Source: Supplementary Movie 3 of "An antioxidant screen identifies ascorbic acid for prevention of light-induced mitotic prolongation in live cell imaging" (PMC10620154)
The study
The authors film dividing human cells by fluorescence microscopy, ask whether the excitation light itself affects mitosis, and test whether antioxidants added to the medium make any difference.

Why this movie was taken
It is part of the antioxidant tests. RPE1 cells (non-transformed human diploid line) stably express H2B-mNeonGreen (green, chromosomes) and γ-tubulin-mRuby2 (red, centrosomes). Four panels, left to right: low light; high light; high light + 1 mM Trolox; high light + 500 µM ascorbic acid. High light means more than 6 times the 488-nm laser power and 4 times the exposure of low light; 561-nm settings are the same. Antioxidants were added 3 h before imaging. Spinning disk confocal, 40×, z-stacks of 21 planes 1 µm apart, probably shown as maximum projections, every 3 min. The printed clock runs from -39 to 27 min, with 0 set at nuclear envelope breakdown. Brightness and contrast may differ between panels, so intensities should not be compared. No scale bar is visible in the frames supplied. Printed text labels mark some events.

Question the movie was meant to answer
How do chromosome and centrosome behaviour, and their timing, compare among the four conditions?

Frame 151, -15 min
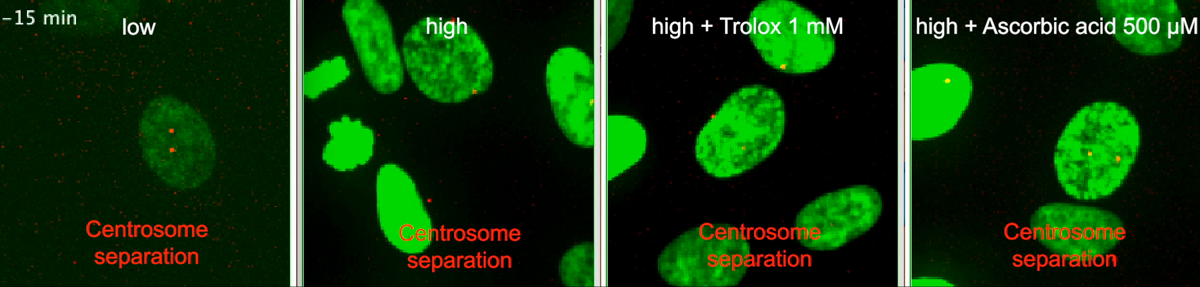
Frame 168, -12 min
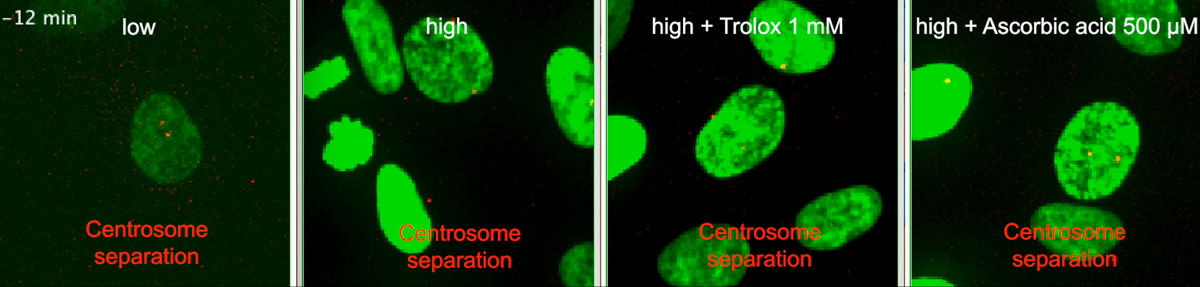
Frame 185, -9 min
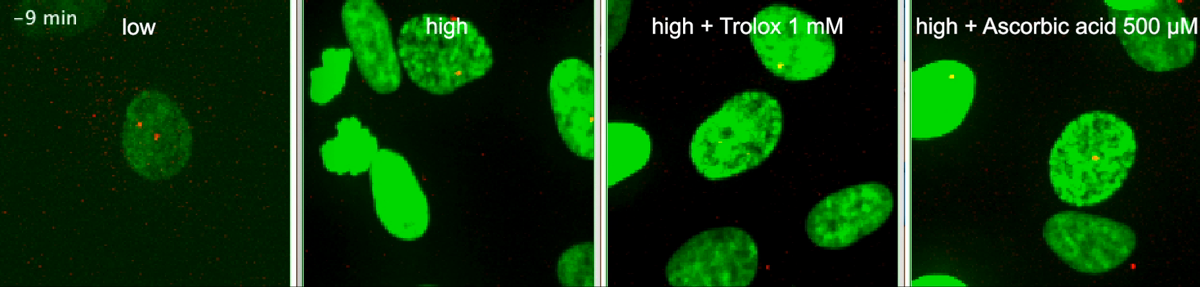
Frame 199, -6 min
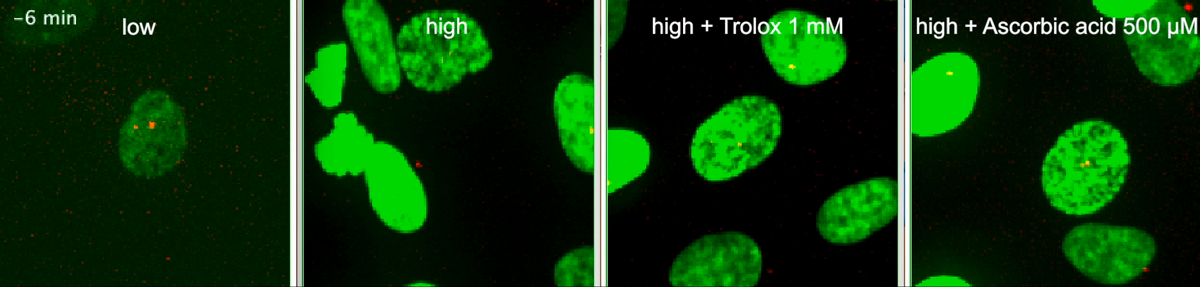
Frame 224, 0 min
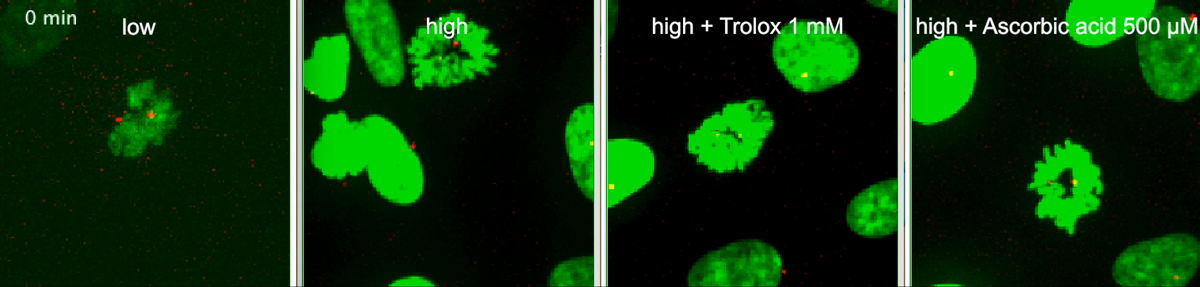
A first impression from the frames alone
Widely parted centrosomes come back together as chromosomes condense, then spread again at envelope breakdown. In both cells the γ-tubulin pair spans much of the nucleus. It then shrinks to touching or closely spaced foci near the nuclear middle between about -12 and -3 min, just as H2B becomes clumped, and reopens within 3 to 6 min of breakdown. In other human cells, separation before breakdown is known to be reversible, and nuclear-envelope dynein can place poles on a short nuclear axis. Matching the collapse to condensation suggests, as inference, a shared trigger such as rising CDK1 activity or cell rounding. The low-light and Trolox pairs shrink less. Projection cannot tell true approach from stacking above and below the nucleus.

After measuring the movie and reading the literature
Paired centrosomes seem to meet before nuclear breakdown
Seen from above, the two centrosomes of some cells spread apart, appear to meet over the middle of the nucleus, then part again as the nuclear envelope breaks down; a likely but untested reason is that they sit above and below the flattened nucleus and do not truly come back together.

What decides this finding, the depth of each centrosome, cannot be measured here: the movies are maximum projections. What follows is about projected distance, and cause is inference.

A centrosome pair must separate so that a two-poled spindle can form. The first reader saw widely spread pairs close up before nuclear envelope breakdown and then reopen. Both named cells do this. In ascorbic acid the gap falls from 60 px at -15 min to unresolved or touching from -9 to -3, and is 54 px at +3. In high light it falls from 55 px at -9 to 11 px at -6 and -3, and is 59 px at +6. Trolox also collapses, with dim foci; low light narrows earlier, reaching 9 px at -18.

Of 13 clocked cells in four movies, 10 can be scored. Four collapse late and reopen, one narrows early, one narrows partly, and four do not narrow. It is therefore frequent in these chosen cells but not general. The clearest repeat is in low light (Movie 1: 100 px at -18, 12 at -6, 104 at +3), so neither intense light nor antioxidant is required.

The link to condensation is weak. By eye the two named nuclei clump as the gap closes, but the low-light pair narrows before H2B texture changes, ascorbic-acid texture does not step up, and four cells condense without narrowing. Saturated green limits this. No shared CDK1 trigger is shown.

Geometry explains the four late collapses best, at about 65%. In three measurable ones the foci meet 0.08-0.17 nuclear radii from the centroid, and several chromosome rings are face on at breakdown with foci inside. RPE-1 centrosomes are reported on the shortest nuclear axis at permeabilisation, with examples above and beneath the nucleus. Stacking followed by spindle tipping would give collapse and reopening. Against this, the near-vertical axis must hold over three time points, brightness could not separate stacking from contact, the low-light pair moves off centre while still narrow, and the lone focus in Movie 4 is off centre. True re-approach under the nucleus remains possible at about 25%; reversible separation and central congression are published, mainly in drug-treated U2OS.

The source paper shows the narrowing in Figs 1b and 3a and Supplementary Fig. 2a but scores only the crossing of 4 µm. Figs 2 and 5, stills of other movies, were not opened. Both explanations are known behaviours, so interest is low unless z-stacks show real contact.

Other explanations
1. True three-dimensional re-approach on one face of the nucleus: about 25%, not excluded by any test run. For: PMC7262599 reports reversible separation and congression towards the nuclear centroid underneath the nucleus, which also predicts central meeting. Against: its congression assays are in G2-arrested U2OS with Eg5 inhibited, and unperturbed U2OS centrosomes often reached about 10 µm, followed by NEBD.
2. A trigger shared with chromosome condensation (CDK1 or rounding), which could act with either geometry: about 10%. For: by eye the ascorbic-acid and high nuclei are becoming clumped as the gap closes. Against: low is narrow by -18 while H2B variation rises only at -6 (0.18 to 0.21); ascorbic-acid variation does not jump (0.19, 0.17, 0.19 at -12, -9, -6); 4 of 10 cells condense without narrowing. In Movie 1 low the texture jump (0.38 to 0.60) comes at -3, after the minimum at -6. Saturated green makes these weak. PMC10791920 says rounding is not the major determinant of centrosome position.
3. Light or antioxidant effect: under 5%, though one cell per condition cannot exclude a change in frequency. Seen in low light, high, Trolox and ascorbic acid; missing in some high-light cells.
4. Tracking error, focus loss or splice: under 5%. Panels advance regularly and foci can be followed; weakest points are Trolox at -9 and -6 and high at -6.

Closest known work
Nearest: PMC10791920 (opened): same cell line, three-dimensional tracking in prophase; shortest nuclear axis at permeabilisation, centrosomes above and beneath the nucleus in lateral projections. Differs: no projected-distance dip found in the passages read; no light or antioxidant comparison. Left as new: only the time course of the dip in ordinary projection movies, an expected consequence if stacking is right.
PMC7262599 (opened): reversible separation, congression to the nuclear centroid underneath the nucleus. Differs: mostly drug-arrested U2OS; RPE position data fixed.
PMC8014196 (opened): review of biased movement to the shortest nuclear axis and envelope dynein, citing Magidson 2011 and Nunes 2020.
PMC3291198 (Magidson 2011): not in the open collection, not read. Nunes 2020 was not read.

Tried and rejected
Brightness of the merged focus as a test of stacking against contact: undecided because red is clipped and the spot elongated. H2B variation as a condensation score: saturated green, and merged nuclei in the high panel and early ascorbic-acid frames. Re-segmenting the high cell failed to separate its neighbour. The detector picks text labels or noise in some frames (low at -30 and -27), so those pairs were set by eye. Not run: depth measurement (no z-stacks), perturbation, and numerical tracking of Movies 2 and 4.

